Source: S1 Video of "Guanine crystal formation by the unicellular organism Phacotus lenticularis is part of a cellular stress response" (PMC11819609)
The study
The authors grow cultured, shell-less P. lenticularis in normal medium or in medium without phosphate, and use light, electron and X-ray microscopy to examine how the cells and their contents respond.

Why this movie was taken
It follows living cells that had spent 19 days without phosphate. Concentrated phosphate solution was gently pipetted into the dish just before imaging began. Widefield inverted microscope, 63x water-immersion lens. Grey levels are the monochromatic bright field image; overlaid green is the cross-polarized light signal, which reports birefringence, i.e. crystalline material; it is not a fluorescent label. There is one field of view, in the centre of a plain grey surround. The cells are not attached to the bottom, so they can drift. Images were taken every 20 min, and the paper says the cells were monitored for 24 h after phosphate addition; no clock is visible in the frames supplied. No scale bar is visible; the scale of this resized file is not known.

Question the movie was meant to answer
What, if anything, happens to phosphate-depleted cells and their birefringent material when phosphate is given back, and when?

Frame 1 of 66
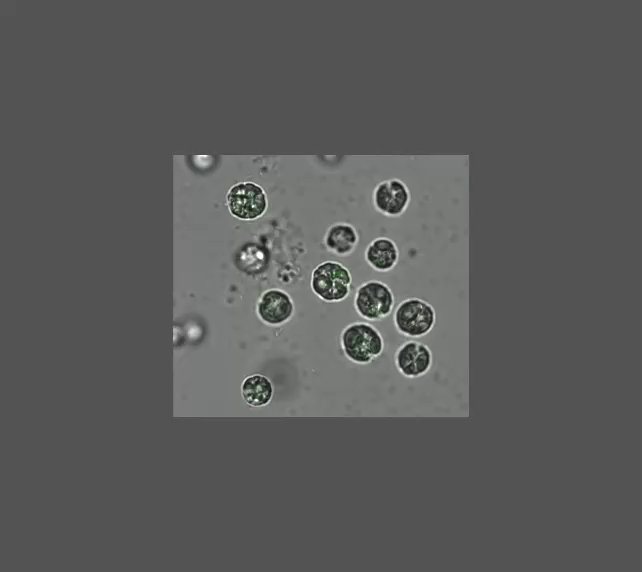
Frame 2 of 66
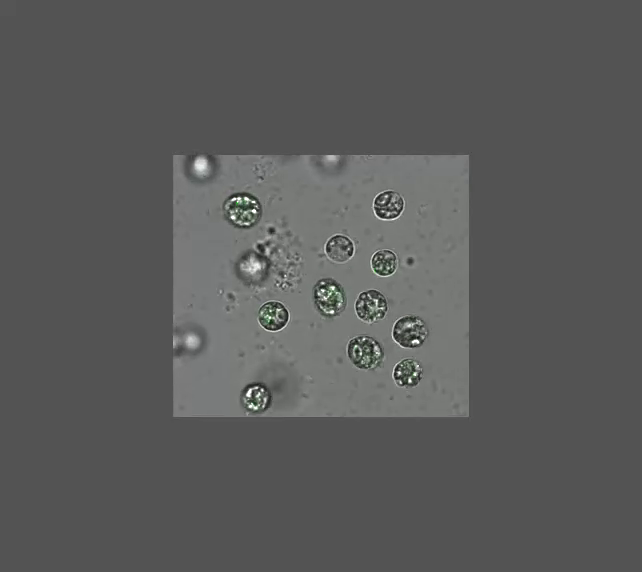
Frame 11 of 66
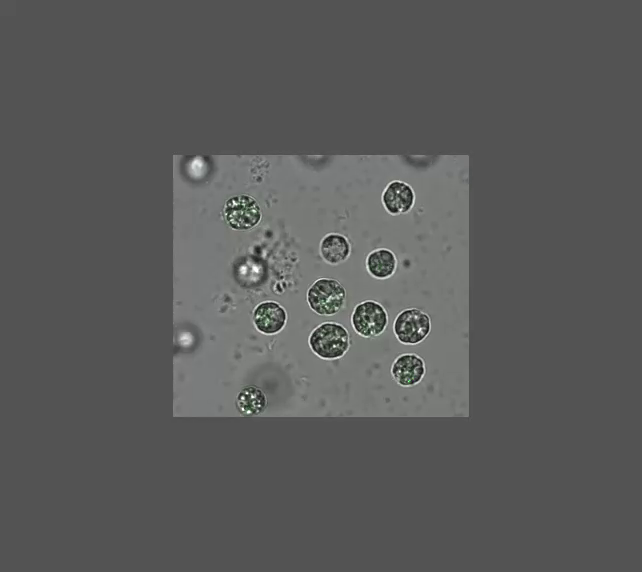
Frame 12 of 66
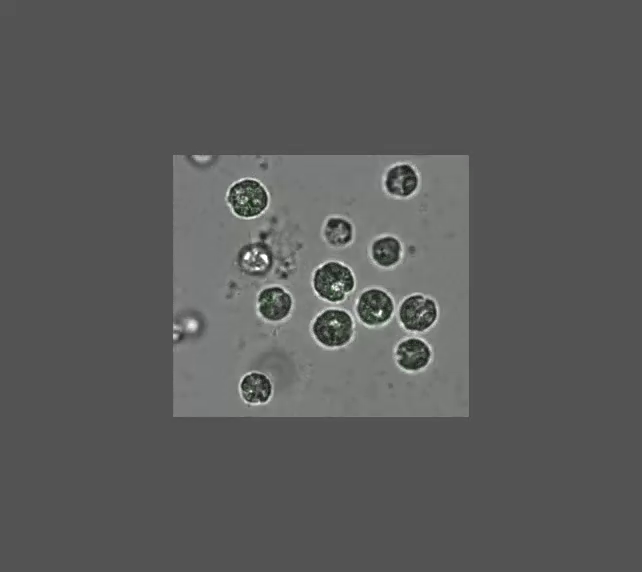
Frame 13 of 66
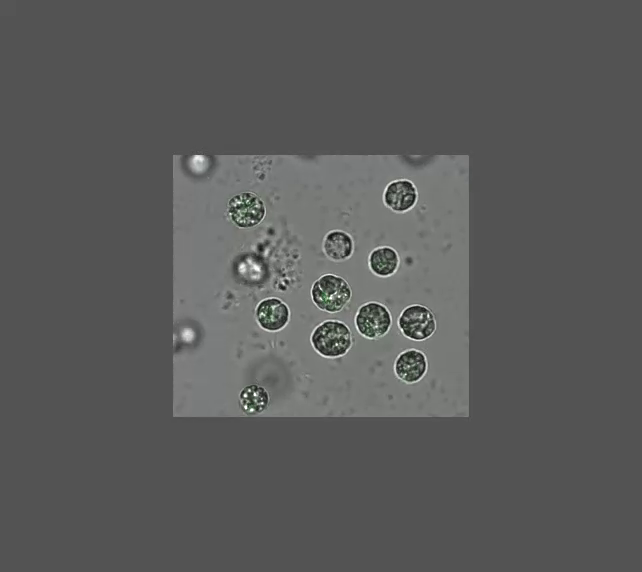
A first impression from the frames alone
Crystalline stores are not cleared by nearly 22 h of restored phosphate. Seen: birefringent specks fade between about 11 and 20 h but are clear again in the right-central, lower-right and lower-left cells when these sharpen in frames 64 to 66. Inference: the dimming was mainly loss of focus. Regrowth therefore does not require rapid, whole-population consumption of the crystals. They may be slow reserves, a sink for surplus nitrogen, carbon or calcium, or be used only after release from division. This matters because a simple phosphate-responsive store would be expected to shrink on refeeding.

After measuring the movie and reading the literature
Algae keep their crystals after phosphate returns
In one group of starved algae given phosphate again, three of six undivided crystal-bearing cells showed as much crystal signal nearly 22 hours later as at the start, and the fading seen midway was probably mostly loss of focus.

What would be needed to show that crystals are not used, a summed z-stack volume per cell and an unfed dish, is not in this file. The evidence below is a brightness overlay from one field.

Phacotus cells starved of phosphate for 19 days fill with birefringent particles that the authors identify as beta-guanine. In the movie the particles appear to fade from about frame 28 and to return in the last frames. The first reader suspected focus.

That is probably right. At frame 12 focus slips for one interval: bright green pixels fall from 695 to 160 and recover to 697 at frame 13. Across 66 frames green follows sharpness (rho 0.85). On frame-to-frame differences this holds for bright pixels (rho 0.56) but is weak for summed green (rho 0.23, p 0.06), so focus is the main cause rather than a proven sole cause.

Among six undivided crystal-bearing cells, three (right-central, lower-right, lower-left) end at or above their early signal by both measures. The other three do not clearly do so: upper-left has 0.83 of matched summed green but 0.54 of bright pixels, right-small keeps summed green but no bright pixel, and left-centre falls to 0.56. These three are still soft in most late frames, so their shortfall could be optical or real. Two crystal-poor cells gain no bright pixels.

The paper's Fig 8 helps. Its 14.6 and 17.0 h panels match frames 45 and 52, placing frame 66 at about 21.7 h, and by eye all six cells still carry bright specks at 17.0 h. The movie is dimmer than the figure at the same times; a better plane from the z-stacks is a likely reason, but inferred.

The wider interpretation is only partly supported. Undivided cells cannot show that regrowth needs no crystal use. That rests on the three cells that divided while still green, as the authors report, adding that mother and daughter totals are hard to compare. Slow use, use after division, dilution, or inactivity of these cells are all untested, as is any role for carbon or calcium.

The source already reports the main point: cells resume division with their crystals, and the signal is gone by seven days. A re-fed Micractinium study describes inclusions that do change, so the behaviour may differ between algae. What remains new is small: a warning that the movie's brightness follows focus, and persistence to about 21.7 h in three of six cells.

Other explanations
1. True loss then regrowth of crystals between about 11 and 20 h. For: the dimming lasts hours. Against: sharpness falls with it, signal returns within frames 62-65 on refocus, and Fig 8C-D is bright inside that interval. Likelihood 0.03.

2. Slow partial use in some cells, hidden by focus and rotation. For: left-centre at 0.56 of early summed green, upper-left at 0.54 of matched bright pixels, right-small with no bright pixel late. Against: these cells are the ones still soft in most late frames; upper-left reaches early summed green at frame 65; all are bright in Fig 8D at 17.0 h. Likelihood of a real loss above 25% in at least one of the six: 0.35.

3. Late change of display scale or colour cast. For: background rises 120 to 127 and the upper-right control gains a faint tint. Against: 0 of 2 crystal-poor cells gain bright pixels. Likelihood as main cause 0.05.

4. Undivided cells are inactive, so their retention says nothing about recovery. For: they did not divide within the movie. Against: intact outlines only; no viability test. Likelihood for some of the six 0.3.

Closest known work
Nearest: the source, PMC11819609 (opened). Same cells, same result to 17 h in Fig 8 and clearance by 7 days in Fig 1. What is left as new is only a focus check and extension to about 21.7 h in 3 of 6 cells.

PMC10218051 (opened, passages): P-starved Micractinium re-fed with phosphate; vacuolar inclusions lose N signal and gain P signal. Same design; differs in that inclusions do change and guanine is not named in the passages read.

PMC6289464 (opened, passages): N-rich inclusions in P-starved Chlorella, Desmodesmus and Nostoc, P-rich ones after refeeding. Fixed sections; N-rich bodies not followed over time in single cells.

PMC7824393 (abstract and passages opened): guanine pools through the Desmodesmus cell cycle by Raman; no starvation and refeeding in the passages read.

Nine searches found no other single-cell record of guanine crystals after phosphate return; the key cited papers on guanine in microalgae did not appear in the search, so this is not proof of absence.

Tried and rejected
My earlier statement that four cells exclude a loss above one half is withdrawn: upper-left fails it nearly (0.54 of matched bright pixels).

Trackers in checks slipped onto borders or neighbours and were discarded. A check carries hand positions from 13 frames to all frames. Its overlay shows the upper-left circle off the cell in frames 15, 17 and 19, so that cell's all-frame early mean (4328) is too low; the sharpness-matched mean (5513) is used instead. Some circles are also off-centre around frames 45-55, so the mid-movie means are approximate.

Unthresholded green was rejected because a crystal-poor cell gains a late tint. Late rises in three cells, and the early rise in right-central (rho with time 0.79), were rejected as proof of crystal growth. Fig 8 was compared by eye only; its pixel values were not available to the script.

